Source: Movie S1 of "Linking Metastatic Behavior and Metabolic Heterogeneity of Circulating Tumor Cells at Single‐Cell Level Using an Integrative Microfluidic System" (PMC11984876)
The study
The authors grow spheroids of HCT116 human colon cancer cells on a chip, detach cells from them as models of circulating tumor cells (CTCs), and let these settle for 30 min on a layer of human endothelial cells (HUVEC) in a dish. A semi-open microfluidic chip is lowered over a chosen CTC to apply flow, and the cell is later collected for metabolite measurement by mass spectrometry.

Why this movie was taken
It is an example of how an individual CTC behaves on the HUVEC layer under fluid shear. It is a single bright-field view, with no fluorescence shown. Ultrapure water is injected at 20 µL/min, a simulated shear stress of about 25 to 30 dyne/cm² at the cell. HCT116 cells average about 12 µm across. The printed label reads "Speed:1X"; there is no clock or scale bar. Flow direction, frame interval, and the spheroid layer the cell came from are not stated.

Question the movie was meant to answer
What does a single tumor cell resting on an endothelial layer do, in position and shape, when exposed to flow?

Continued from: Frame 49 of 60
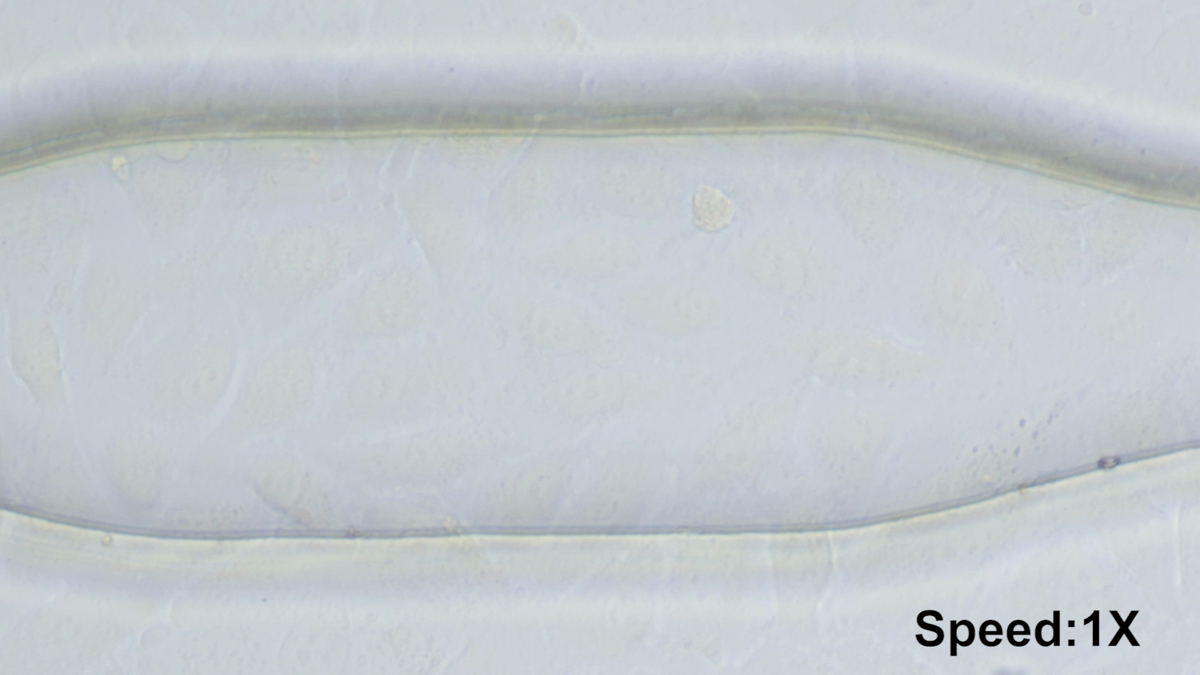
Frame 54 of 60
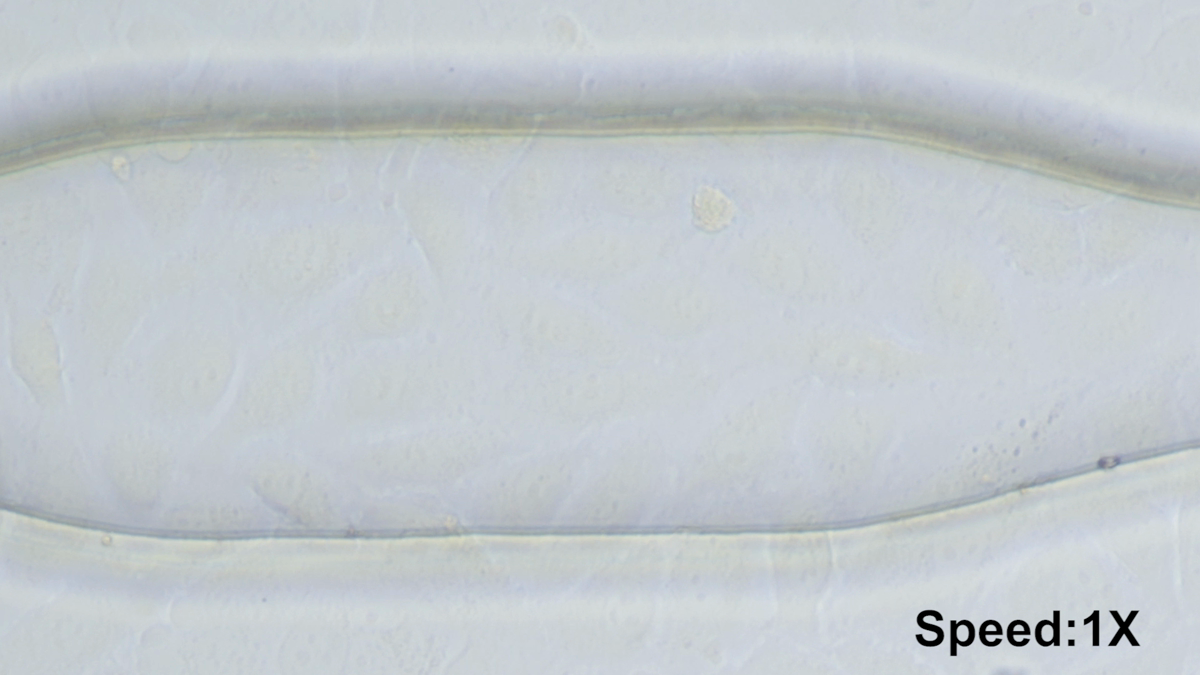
The tumor cell's detachment looks complete: it does not return or get recaptured in view, and no membrane, nucleus or sticky DNA remains on the endothelium where it last held. The HUVEC nuclei and borders keep their positions with no gap opening, so its bonds or tethers let go without visibly tearing the layer, although small tears or receptor fragments left behind would be invisible here.

The granular neighbor also keeps its place and bumpy outline. Neither it nor the HUVECs visibly turn into pale ghosts, which modestly favors an intact tumor cell being swept away over osmotic lysis. The tumor cell did appear to swell before it left, however, and cells differ in how much water stress they tolerate, so this does not settle the matter.

With no drifting particles to reveal the flow, the neighbor's stillness is evidence of resistance only if injection continues, and it may simply sit in weaker flow nearer the wall.

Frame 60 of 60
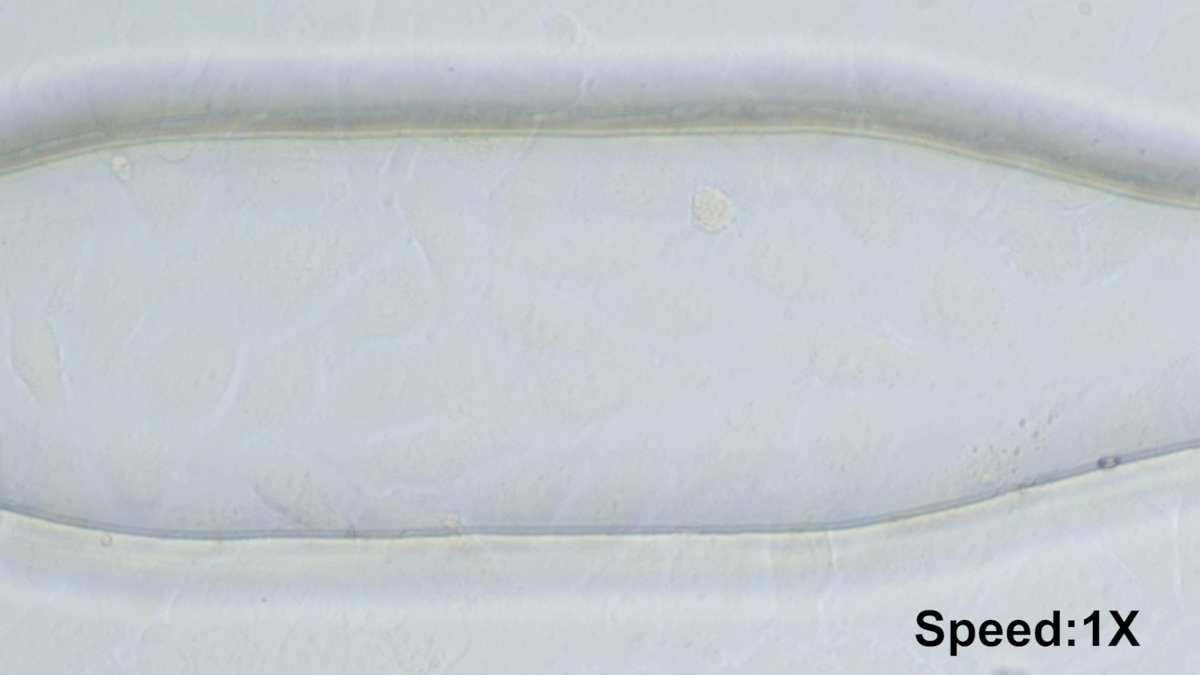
The system did not visibly change: the tumor cell stays gone, the granular neighbor holds its place and outline, and the HUVEC nuclei and borders remain in register with no gap opening. The endothelium therefore shows no delayed retraction where the cell let go, at least over this short time.

Taken together, this tumor cell stayed close to round, slipped along the endothelium in uneven steps, swelled modestly near the end, then vanished abruptly. That fits a stiff cortex over a small, weak contact, with bonds failing and re-forming until recapture stopped, though the receptors were never seen and lysis is not excluded. Drag and water stress acted together, so the movie cannot say which one ended the hold. One cell cannot show whether this is typical of HCT116.

The HUVECs are poor witnesses to osmotic damage: flat cells in a confluent layer would swell mainly upward, which bright-field barely shows. The rounded tumor cell was the better gauge while it lasted, and it did enlarge.

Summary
A tumor cell on endothelium is held by bonds or tethers at a small contact while flow drags on it. Which gives way first, contact or cell body, sets its fate. Frames 1 to 20 are a title card, on which the authors call this behavior "stable rolling". There is no clock, so times are frame numbers. At frame 21 the cell is a smooth, unspread sphere. It creeps less than 1 µm toward the tapering end of the chamber by frame 28 (assuming a 12 µm cell), then breaks into faster motion around frames 30 to 32. From there it averages about 1.1 µm per frame in uneven steps, having gone about 4.5 µm by frame 32 and 14 µm by frame 41. Bonds probably failed and re-formed as it rolled, with some sliding. Between frames 41 and 45 it widens to about 7% above its starting diameter, probably by taking up water. At frame 47, about 21 µm from its frame 21 position, only a pale imprint remains, and by frame 49 it is gone. Washout of an intact cell is my preferred reading, but lysis is not excluded. The granular neighbor slips nearly 2 µm by frame 36, settles in a new posture and holds. The HUVEC layer shows no gap through frame 60.

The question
The movie answers this partly. Position is clear: the cell is displaced along the endothelium in uneven steps by nearly two diameters (frames 21, 32, 41, 47), then disappears from view (frames 49 to 60). Shape is fairly clear: it stays close to spherical, without spreading or lasting elongation, but its leading side is drawn into a blunt point at frames 39 to 43 and it swells modestly by frame 45. Rolling is favored through frame 36, because the internal mottling shifts toward the leading side as the cell advances, but the shift is smaller than a clean roll of its upper surface would give, and one step (frames 41 to 43) shows no turning. The ending is unresolved, since the ghost fits partial exposure best but lysis is possible. Flow onset and frame interval are unknown, so neither speed nor response to a given shear can be measured, and this is one cell.

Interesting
First, the cell's motion is uneven, with advances of about 1 to 3.5 µm between distinct images. Many video frames are repeats, so apparent pauses on them mean nothing, but the cell is blurred along its path in some images (frames 36, 39, 45) and sharp at its trailing edge in others (32, 41, 43), so its speed really varied. Small bond clusters or tethers may fail and catch again, or the pump may pulse; moderately sure of the slips, unsure of the cause. High-speed imaging with tracer beads, plus blocking E-selectin, CD44 or integrins, would test it.

Second, the cell swells before it is lost. Tumor cells in two companion movies enlarge more, by roughly a quarter to a third in diameter, and the one in the movie I followed to detachment (Movie 2) leaves without a ghost; fairly confident of the swelling, less of its role. Water could weaken the hold, by diluting the calcium that selectins need [PMC11294169] or enlarging the body exposed to drag, and it matters because the cell is meant for metabolite measurement. Comparing water with isotonic buffer at equal shear, with calcein and propidium iodide, would separate water stress from shear and lysis from washout.

Third, the neighbor turns once as it slips, mostly between frames 34 and 36, and keeps the new outline and surface pattern to frame 60. It may have rolled onto a fresh, firmer contact; low confidence. Membrane-labelled three-dimensional imaging and local flow mapping would help.

